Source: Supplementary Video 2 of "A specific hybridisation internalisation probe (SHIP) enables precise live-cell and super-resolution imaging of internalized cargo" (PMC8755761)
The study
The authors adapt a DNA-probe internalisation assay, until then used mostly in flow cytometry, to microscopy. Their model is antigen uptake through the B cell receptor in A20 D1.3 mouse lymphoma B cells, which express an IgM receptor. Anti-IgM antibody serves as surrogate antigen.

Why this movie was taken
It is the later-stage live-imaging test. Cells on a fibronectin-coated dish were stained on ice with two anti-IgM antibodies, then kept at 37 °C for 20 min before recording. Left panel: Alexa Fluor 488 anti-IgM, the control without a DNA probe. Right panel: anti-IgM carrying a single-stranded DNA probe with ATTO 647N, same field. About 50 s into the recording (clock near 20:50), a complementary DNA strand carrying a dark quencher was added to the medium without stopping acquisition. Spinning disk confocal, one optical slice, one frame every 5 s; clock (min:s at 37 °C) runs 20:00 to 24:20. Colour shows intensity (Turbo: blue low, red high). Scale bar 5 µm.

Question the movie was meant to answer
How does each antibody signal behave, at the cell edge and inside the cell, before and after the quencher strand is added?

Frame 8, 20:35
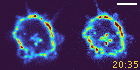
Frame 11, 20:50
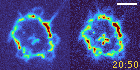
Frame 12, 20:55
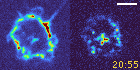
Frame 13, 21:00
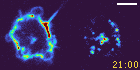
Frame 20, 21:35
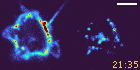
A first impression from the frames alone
A receptor patch and the row of endosomes beneath it share one life cycle. Seen: both antibodies build up in the patch from about 20:25-20:50, before quenching. After quenching, several protected spots form a row just inside and follow the flank as it moves. The patch shrinks mostly from 22:25. Two spots about 1.4 µm apart at 22:20 close to about 0.75 µm at 22:45 and look like one by 22:55. They then reappear as separate spots moving inward by 23:05-23:10, while the patch disperses. Inference: patch and endosomes may be held by one cortical scaffold whose release frees both. An uptake hot spot is another option. No scission is seen, and a changing slice could link the two by chance.

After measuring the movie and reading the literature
Antigen spots lie under one receptor patch
In one B cell, spots of quencher-protected antigen lay along a dense surface receptor patch and separated from the cell edge as the patch faded, but a second bright patch in that cell had no such row and a second cell gave no inward departure in two patch dimmings, so a shared life cycle is not shown.

The first reader's description holds in nearly every number, for one patch in one cell. The shared life cycle does not pass the tests that could be run, and the decisive ones (volumes, an actin label, drugs, many cells) cannot be run on these files.

B cells gather antigen-bound receptors into dense surface regions and take them up. Here the upper-flank region brightens from 161 to 185 before quenching and to 221 later, while the rest of the rim does not. After quenching about three protected spots per frame lie along it, a median 0.23 µm from the membrane ridge. Channels are aligned, and signal between spots is low, so simple surface residue is unlikely.

Between 22:25 and 23:00 the patch loses almost 40% of its signal. The main spot goes from 0.17 µm deep at 22:40 to 1.67 µm at 23:05. Spots near this flank drop from 1.7 to 0.1 per frame, while the count elsewhere stays at 1.0. Two spots close from 1.44 to 0.67 µm; after 22:55 they cannot be told apart, so fusion and re-splitting are not shown.

The evidence against coupling is substantial. The edge itself moves out 0.7 µm as the flank rounds up, giving about half or more of the gap. Total 488 falls 21%, and near-rim signal in both channels falls at other angles as well, as a change of slice or cell shape would give. A second bright region in the same cell has no excess of protected signal, and without the main patch the match between surface and protected signal in this cell is not significant. In Movie 1, the only independent cell measured, protected signal does follow surface density (r = 0.76; 0.82 without its main patch), though partly unquenched surface could add to that. But its patch dimmed twice with no lasting inward departure of the bright spot (0 of 2), and in the first episode patch and spot dimmed and recovered together.

The source paper prints this cell (Fig. 3) and reports endosomes near the membrane, without discussing the patch in what I read. Its Fig. 1D circles dense surface antigen as not internalised. The nearest known idea is tethering of endosomes to cortical actin by myosin VI in HeLa cells (PMC5469940).

Verdict: observation confirmed in one cell; spots under the patch are seen; their origin and any scaffold are untested; joint release is one coincidence that did not repeat. What is left as new is that single timed event.

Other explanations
1. CHANGE OF SLICE OR WHOLE-CELL SHAPE as main cause of the joint timing (about 40%; overlaps with the committed reading). FOR: total 488 falls 21% (f30-40), rest of rim 91 -> 69, lower-left region 151 -> 81; near-rim 488 and 647 fall together at other angles too; an earlier shape/slice event at f24-26; in Movie 1 patch and spot dim together and recover, spot 144-255 -> 50 -> 230. AGAINST: spot count falls only at the upper flank, and spots stay visible while separating.

2. COMMON CORTICAL SCAFFOLD, released (about 6%). FOR: coincidence within about two frames in 1 event; tethering known in HeLa (PMC5469940). AGAINST: 0 of 2 in Movie 1, no row at the second patch, edge motion, no actin label; a lower-flank spot is back at 0.40-0.46 µm from the edge at f46-50 without a bright patch (linking inferred).

3. UPTAKE HOT SPOT without any shared release (part of the committed reading). FOR: in the patch sector protected signal is 3.5 times the rest for 2.2 times the 488. AGAINST: 488 saturates so its ratio is a lower bound; lower-left region has none; Fig. 1D shows dense surface antigen circled as not internalised.

4. UNQUENCHED RESIDUE OR OPEN PITS (about 10% for some spots in Movie 2, more in Movie 1, where 647 excess, 23 vs 9, is close to the 488 excess, 129 vs 57). AGAINST in Movie 2: punctate, dim between spots, later inside.

5. FUSION THEN SPLITTING: not supported; below resolution.

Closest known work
NEAREST: PMC5469940 (opened, passages). Myosin VI tethers RAB5/APPL1 endosomes to cortical actin; its loss sends them to the perinuclear area. Same: the tether-and-release idea. Differs: HeLa cells, no receptor patch, perturbations done.

PMC8755761 (source, opened): this same cell, near-membrane endosomes and later clustering; no patch coupling described.

PMC9097226 (opened, passages): review; clathrin at BCR-antigen clusters, actin in uptake, ezrin release before raft uptake. Covers the hot-spot reading.

PMC8419706, PMC6917489, PMC9398492: abstracts only; uptake by endophilin A2, actin foci in synapses, IgM patches and caps.

LEFT AS NEW: only the one timed coincidence of patch fading and spot-edge separation in one B cell, without a tested cause.

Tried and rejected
First contour finder failed; a second let the centre jump (e.g. f42-53). Its rim-zone correlations were repeated with the smooth-path ridge and agree for f13-33. Pair tracking after 22:55 rejected for lost identity. Column-wise depth in Movie 1 picked up clock digits, replaced by a nearest-ridge measure. Misregistration rejected. Bleaching unlikely to be the main cause: total 488 stable to f23, falls, partly recovers. My earlier statement that near-rim loss is purely local was narrowed: the spot count supports it, near-rim brightness does not. My earlier statement that the spatial match holds round the rim in this cell was dropped: it comes from the patch sector.

